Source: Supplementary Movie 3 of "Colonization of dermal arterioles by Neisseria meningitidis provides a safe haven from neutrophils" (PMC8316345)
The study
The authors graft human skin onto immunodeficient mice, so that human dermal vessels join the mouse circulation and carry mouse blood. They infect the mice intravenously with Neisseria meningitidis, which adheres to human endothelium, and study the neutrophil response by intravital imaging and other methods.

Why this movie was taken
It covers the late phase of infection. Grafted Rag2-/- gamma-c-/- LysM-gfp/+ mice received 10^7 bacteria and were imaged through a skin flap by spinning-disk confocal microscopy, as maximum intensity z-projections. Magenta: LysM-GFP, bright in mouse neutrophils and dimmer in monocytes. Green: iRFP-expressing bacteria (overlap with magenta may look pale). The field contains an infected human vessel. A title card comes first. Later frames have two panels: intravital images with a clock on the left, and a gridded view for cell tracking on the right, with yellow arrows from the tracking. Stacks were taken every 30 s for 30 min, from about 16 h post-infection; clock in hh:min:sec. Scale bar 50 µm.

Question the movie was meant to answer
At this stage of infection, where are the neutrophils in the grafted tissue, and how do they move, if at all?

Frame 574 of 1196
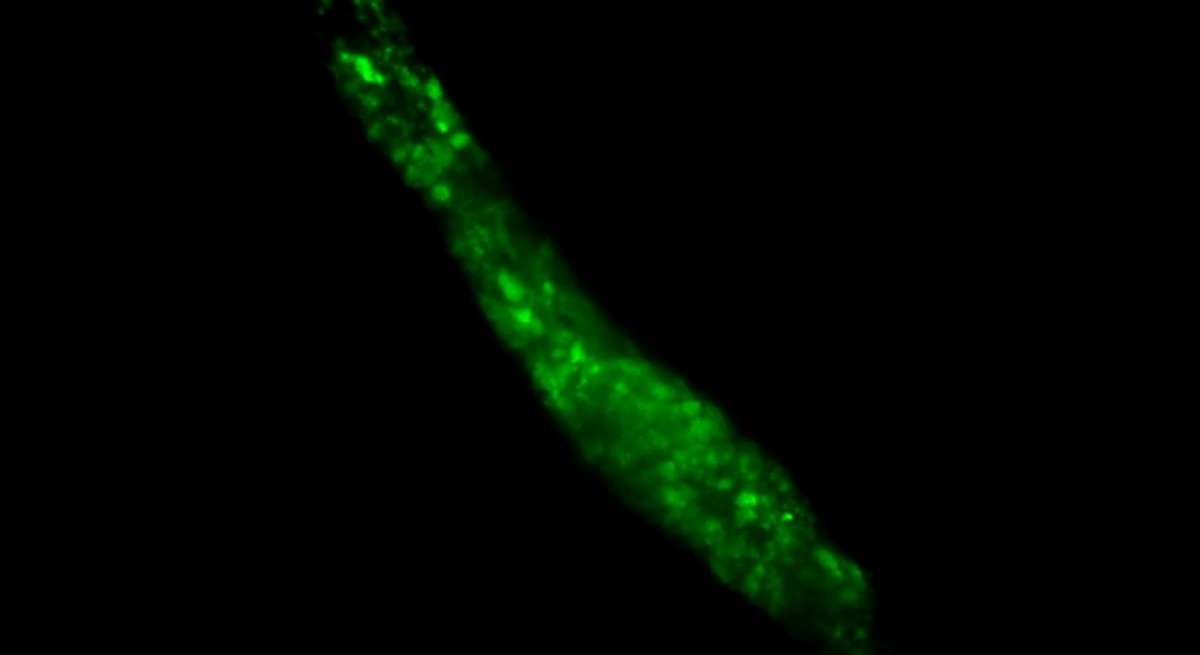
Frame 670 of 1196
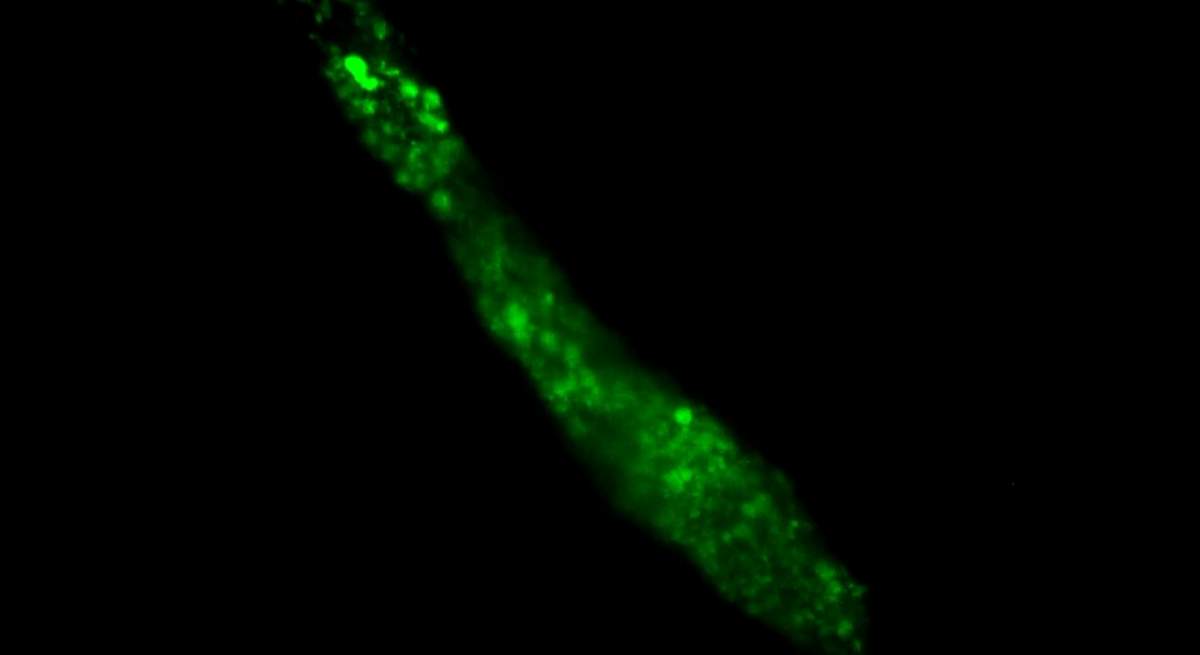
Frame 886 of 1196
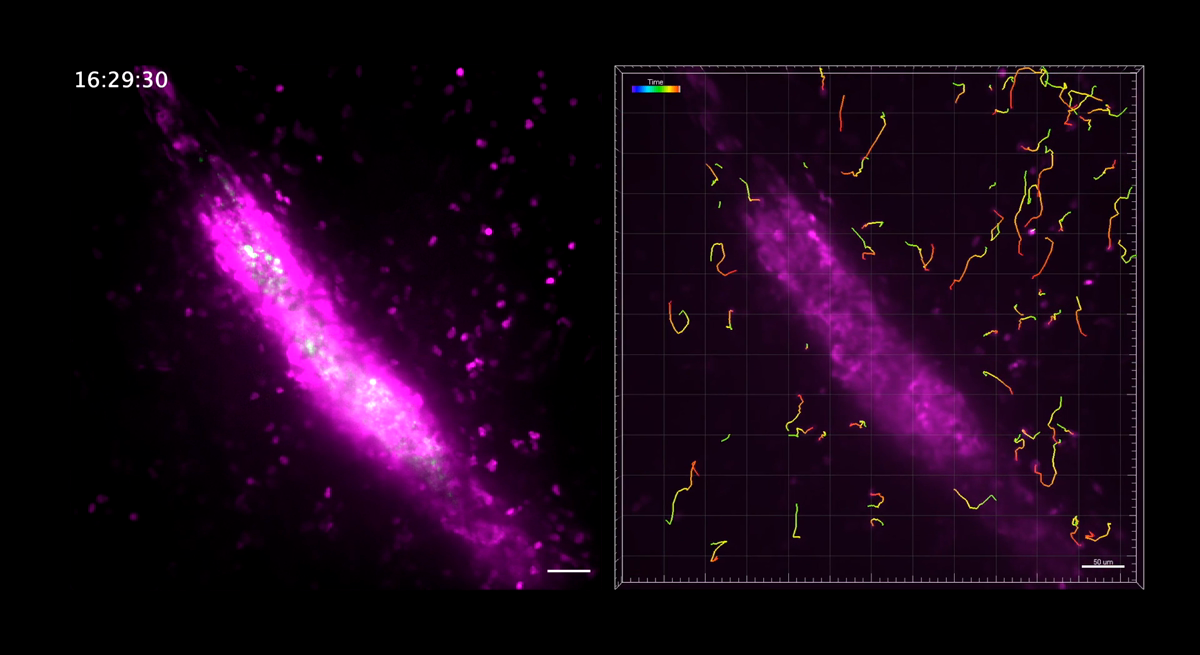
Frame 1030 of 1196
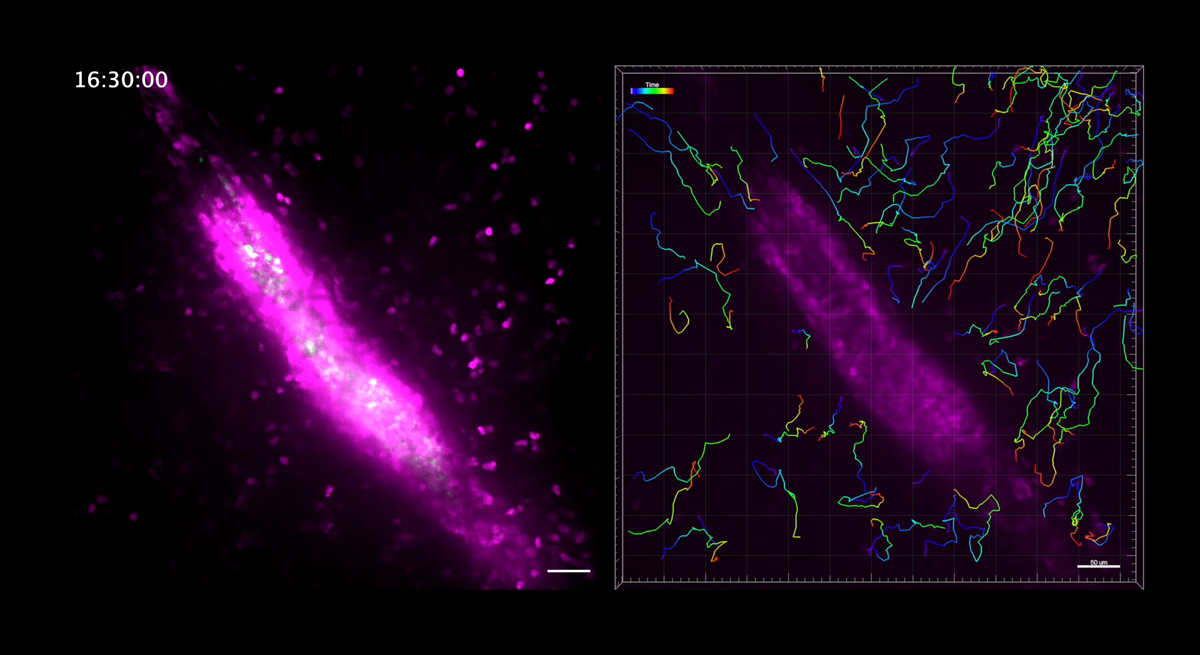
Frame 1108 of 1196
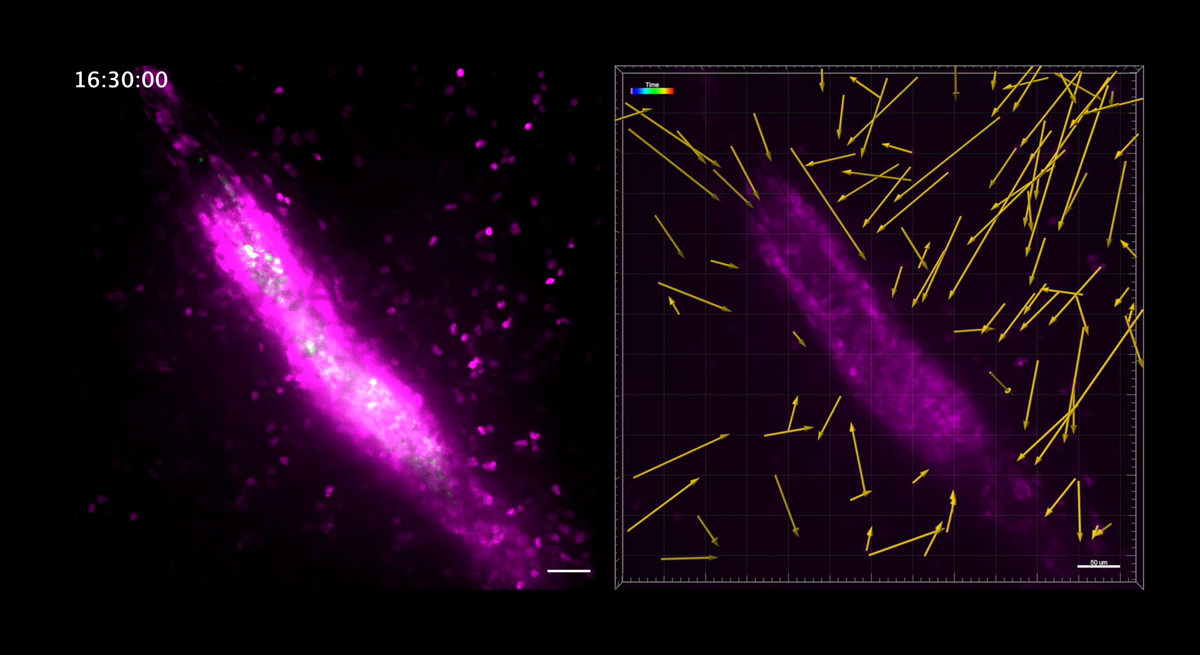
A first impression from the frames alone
Dermal neutrophils may be heading for one part of the vessel rather than its nearest wall. Seen: arrows on the populated side run mostly obliquely, many nearly parallel to each other, rather than taking the shortest line to the vessel. Beyond the upper end on the sparse side several lie almost along the vessel axis, and lower on that side many slant up toward the vessel. Inference: a uniform line source should give perpendicular headings. A focal source, such as the wide bacteria-rich segment or a swarm centre inside the sheath, would give oblique converging ones. Contact guidance by dermal fibres could also do it. In other tissues swarming neutrophils relay leukotriene B4 from discrete centres.

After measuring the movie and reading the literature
Neutrophils approach an infected vessel at a slant
In one movie, most tracked skin neutrophils (82 of 91 arrows) head towards the nearest part of the neutrophil sheath around an infected vessel, with a modest shared slant towards one end whose cause is unknown, and there is no good evidence for a single target inside the vessel.

Untested or unfavourable first. No other 16 h field is available, depth is lost in the projection, and collagen and attractants were not imaged. Cell by cell, the arrows do not distinguish the nearest sheath from the wide bacteria-rich segment: 44 of 91 are closer to the former, and 16 of 30 where the predictions clearly differ. The median deviation is even slightly smaller for the wide segment.

What is seen: an infected vessel wrapped in neutrophils, with dermal neutrophils converging on it. Of 91 arrows, 82 point towards the nearest sheath, and 107 of 132 tracks in my own re-tracking do. The headings are slanted, as the first reader noticed: 27° from the perpendicular towards the lower right end (14-41°), secure on the populated side only (n=66; the other side has 25 arrows and an interval that includes zero).

Part of the slant is geometry. The sheath is finite and bulging, and all 15 cells beyond its upper end head towards its nearest part. Against the nearest sheath point 19° remains (10-28°). Edge selection and the 3.3 µm drift do not remove it from the arrows. In my own tracks drift correction leaves only a small gain for the bias (about 2-3 units for most subsets), so it is modest.

Is there a focus? On the populated side cells lean the same way all along the vessel (rho -0.08), while the sparse side suggests reversal (rho -0.58, n=25). Beyond the wide segment only 8 of 23 arrows and 14 of 42 own tracks turn back. For the arrows, sheath attraction with a shared bias beats a free point at every block size, and simulated cells aimed at the wide segment never reproduced the observed advantage, even with correlated noise (0 of 80). Own tracks are less clear: uncorrected, a free point leads slightly at two of three block sizes; corrected, the bias model leads in the pooled data. Where a point is fitted, it seldom falls at the wide segment (2-8% of resamples), and for the populated side it lies outside the field in 95%, which means nearly parallel headings.

So a swarm centre in the vessel is not supported, though an attractant graded towards the lower end is not excluded. Nearby paths minutes apart are hardly better aligned than distant ones, which speaks against strong guidance by fibres.

The paper prints the arrows (Fig. 1e) and reports convergence without analysing angles. What is left as new is one slant of unknown cause in one field, of low interest until repeated in 3D.

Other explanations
1. Focus at the wide iRFP segment or a swarm centre inside the sheath, about 10%. For: smaller median deviation and ties in the cell counts above; lower-left reversal. Against: bootstrapped focus falls near that segment in only 2-8% of resamples of own tracks and inside the sheath in 2-30%; 13% inside for arrows; upper-right and lower-left sides fit different points; simulations from it gave 'point' as winner in 75 of 80, or 72 of 80 with correlated noise, unlike the arrows.
2. Attractant stronger towards, or lying at or past, the lower right end (best own-track point 239-287 µm down the axis), about 30% as cause of the slant; compatible with the best reading and not separable from a uniform vector.
3. Sheath attraction alone, the slant being residual geometry, drift or correlated tracks, about 30%. For: small gain after drift correction in own tracks. Against: arrow simulations and the 10-28° interval. The first reader's perpendicular rule does not hold for a finite bulging source (inference).
4. Contact guidance or shared routes, about 15% as cause. Against strong guidance: paths of different cells >3 min apart and <10 µm apart show no axial alignment (cos 2θ -0.02; cos 0.27 against 0.23 at 40-80 µm). Collagen was not imaged.
5. Drift or edge selection as the whole explanation: rejected for arrows; contributes in own tracks.

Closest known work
Nearest opened: PMC8316345 (source): same arrows and the convergence; left as new is only a modest shared slant in this one field, cause unknown.
PMC7372224 (opened, passages): zebrafish wound swarming, measures motion with the angle to the nearest wound point, the same geometry as my baseline; differs in tissue and in having a wound core.
PMC9038224 (opened, passages): swarming review; says neutrophils do not follow predetermined tissue paths; focal damage, not an infected vessel.
PMC9672103 and PMC3554624: abstracts from search only; extravasation hotspots at mast cells, and the xenograft infection model.

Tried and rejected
Fixed direction, infinite perpendicular line, iRFP- and GFP-weighted fields (1/r, 1/r2), nearest iRFP pixel. The iRFP map of a check included panel borders and was replaced. Distance bins and time halves gave no clean pattern. Route sharing weak. My earlier draft quoted one block size and said the model order in own tracks matched; checks show it does not always, and the claim is narrowed. An independent-heading simulation with 150 runs is superseded by the correlated-noise version. Could not be run: 3D vectors, collagen imaging, receptor blockade, other 16 h fields.

